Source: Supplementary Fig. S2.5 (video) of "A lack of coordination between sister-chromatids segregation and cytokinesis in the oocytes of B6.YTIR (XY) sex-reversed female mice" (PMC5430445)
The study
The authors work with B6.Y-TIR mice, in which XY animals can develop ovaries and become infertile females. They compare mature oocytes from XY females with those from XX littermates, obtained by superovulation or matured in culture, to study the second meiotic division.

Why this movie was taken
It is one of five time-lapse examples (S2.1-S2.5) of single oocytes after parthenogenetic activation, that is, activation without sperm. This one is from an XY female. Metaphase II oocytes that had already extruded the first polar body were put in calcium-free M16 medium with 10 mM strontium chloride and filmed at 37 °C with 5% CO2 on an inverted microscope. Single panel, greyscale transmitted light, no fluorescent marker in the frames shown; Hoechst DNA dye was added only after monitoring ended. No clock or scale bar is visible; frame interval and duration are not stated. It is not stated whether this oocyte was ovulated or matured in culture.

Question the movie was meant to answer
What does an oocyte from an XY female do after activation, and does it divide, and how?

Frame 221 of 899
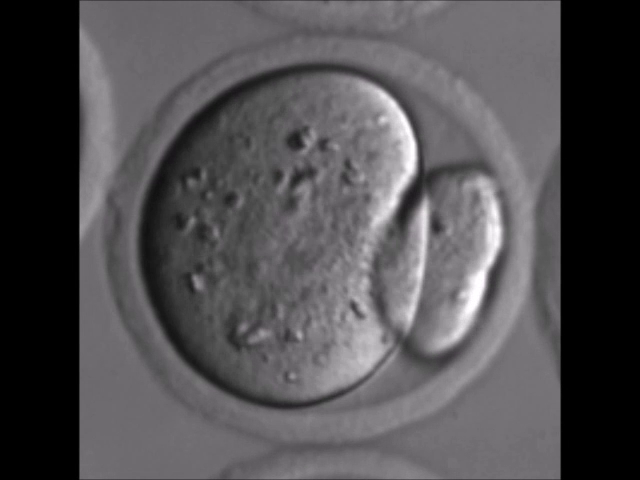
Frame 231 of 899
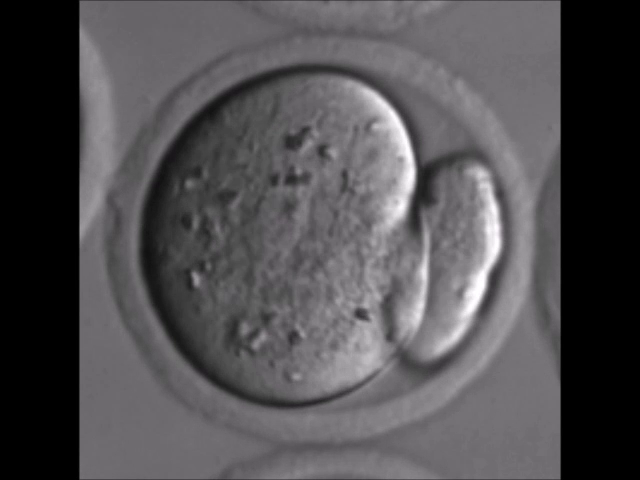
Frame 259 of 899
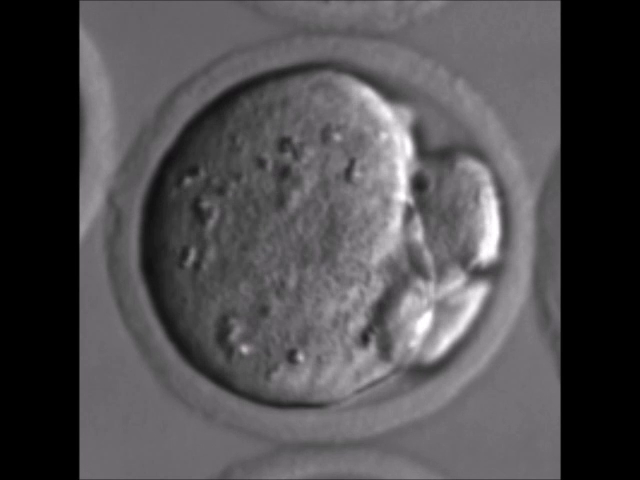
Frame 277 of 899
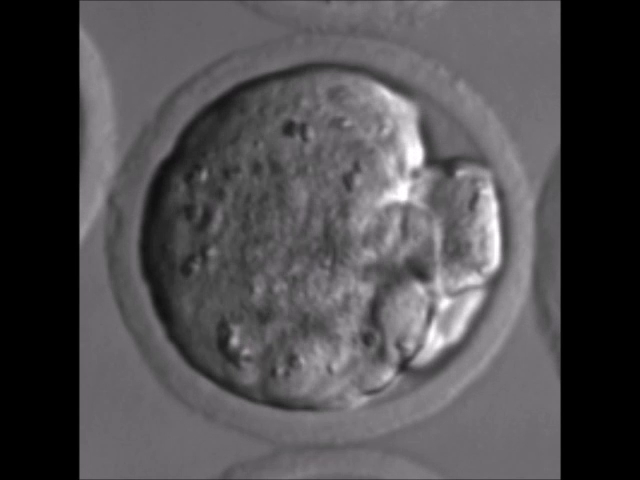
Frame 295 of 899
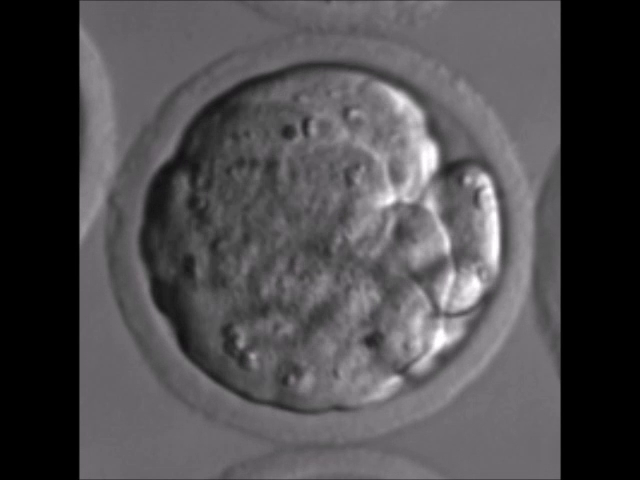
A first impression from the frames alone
The first polar body furrows into two lobes just ahead of the egg's general contraction. Seen: the polar body's outer face is smooth at 204, dented at 221-229, deeply cleft at 255-259, and crossed by a thin, tight boundary at 277-306. The egg's own surface is still smooth at 255. Inference: a large polar body may inherit enough cytoplasm, spindle and calcium-responsive machinery to resume meiosis with the egg, slightly sooner because it is smaller. If so, it is a sister cell reading out the same activation. Fragmentation or squeezing by the egg would look similar.

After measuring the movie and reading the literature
Large first polar body splits after egg activation
In one mouse egg activated without sperm, the unusually large sister cell left from the previous division pinched into two lobes a few images before the egg's surface ruffled all over; whether each lobe received DNA is not established.

First, what is missing: no chromosome, spindle or calcium record of the polar body during the event, no unactivated control, and one oocyte. The idea that the polar body resumed meiosis is therefore untested.

A mature mouse egg waits in metaphase II beside its first polar body, the small sister that took half the chromosomes. Strontium starts the second division, and the polar body usually decays at about this time. In this egg from an XY female (1 of 1) it instead furrows.

The movie holds about 98 real images, each repeated eight to ten times. The polar body is large, by eye 7-8% of egg volume. Its outer face is rounded at 215, dented at 221-229, notched at 241, deeply cleft by 249-257 and crossed by a thin partition by 269-279. Frame-to-frame change there jumps to 0.50 at 223, against 0.09-0.29 before; the far egg rim becomes lastingly active only at 279-289. That is about six images' lead over far-rim ruffling, but three or four over local egg irregularity. Against even that, the egg-polar body groove deepens in the image of the first dent, change at the egg's top is slightly raised at 205-215, and rises at 233-243 are confounded by registration jumps. 'Ahead of the egg' holds only for general ruffling. The lower lobe is lost from view after about 351.

None of five other movies shows a splitting polar body. Three can be judged (S2.1-S2.3), and in all three it pales or collapses; S2.4 and S3.1 cannot. None is as large, so size and chance cannot be separated.

The paper times 'first polar body degradation' before second polar body extrusion (Fig. 5C), labels this movie symmetric division, and in the passages read says nothing of the polar body splitting. Its Fig. 5A prints this egg with the cleft visible and an end-point DNA stain. Enlarged, two compact spots lie on the polar-body side: one in the surviving round cell, one just below its boundary. This leans against all chromatin lying in one lobe, but the thumbnail is tiny and the second spot may belong to the egg.

I favour true cytokinesis of a living, oversized polar body (about 45%) over fragmentation (35%), squeezing (15%) or a hidden bleb (5%). The nearest opened paper shows large DMSO-made sister cells extruding second polar bodies after sperm injection (PMC4074394); pig polar-body chromosomes finish meiosis in egg cytoplasm (PMC3849472). What remains new is one untouched polar body furrowing in time-lapse. The authors' full-resolution Hoechst image would be the immediate test.

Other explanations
1. Fragmentation or degradation of PB1 without chromosome segregation (about 35%). For: the paper times 'first polar body degradation' before second polar body extrusion (XY about 80 versus 110-150 min, Fig. 5C), and this event takes that place in the order. 3 of 3 judgeable other PB1s degrade. PB1 becomes granular later. Against: one medial furrow, no lysis, two compact DNA spots (weak).
2. Squeezing or folding by the egg (about 15%). For: the PB-egg groove deepens in the same image as the first dent, egg-top change is slightly raised two images earlier, PB1 lengthens against the zona, and the lower lobe flattens as the egg ruffles. Against: the notch forms on the zona-facing side and deepens while most of the egg outline is smooth.
3. A second polar body or egg bleb beneath PB1 read as the lower lobe (about 5%). Against: notch and lobes arise within the single PB1 outline at 241-257. A bleb beside it from 259 complicates later frames.
Not the sole cause: drift, focus or repeated frames. The dent persists over successive distinct images, and at 223 the registration shift is only 0.6 px.

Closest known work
Nearest, opened: PMC4074394. DMSO-treated mouse oocytes formed large polar bodies or 2-cell-like MII; after a sperm head was injected into each 'blastomere', each extruded a second polar body and began cleavage. Same: an enlarged sister cell can complete meiosis II. Differs: sperm in each cell, near-equal sister, no strontium, no XY, no time order. Left as new: an untouched large PB1 furrowing in time-lapse alongside strontium activation of its egg, n = 1.
PMC3849472 (opened): porcine PB1 chromosomes complete meiosis II in enucleated MII eggs after activation. Differs: egg cytoplasm supplied.
PMC3256179 (opened): high cAMP makes meiosis I symmetric, with furrow regression. Differs: first division, no PB1 response.
PMC11989818 (abstract opening only): human second polar bodies fragment or ruffle; supports the fragmentation rival in a different cell.
PMC5430445: source, opened.
From memory only, not found by search: Mos-deficient mouse eggs with large polar bodies that may cleave, and classical PB1 division in other animals. If correct these would lower novelty further.

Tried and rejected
Automatic cleft-depth trace: contaminated by zona-edge points, discarded. The 233/243 egg-rim rises: coincide with registration jumps, so left undecided. Clock time: no interval given, so image counts only. Following the lower lobe to the end: lost after about 351. Searches for Mos-null eggs and natural PB1 division returned no matching paper.

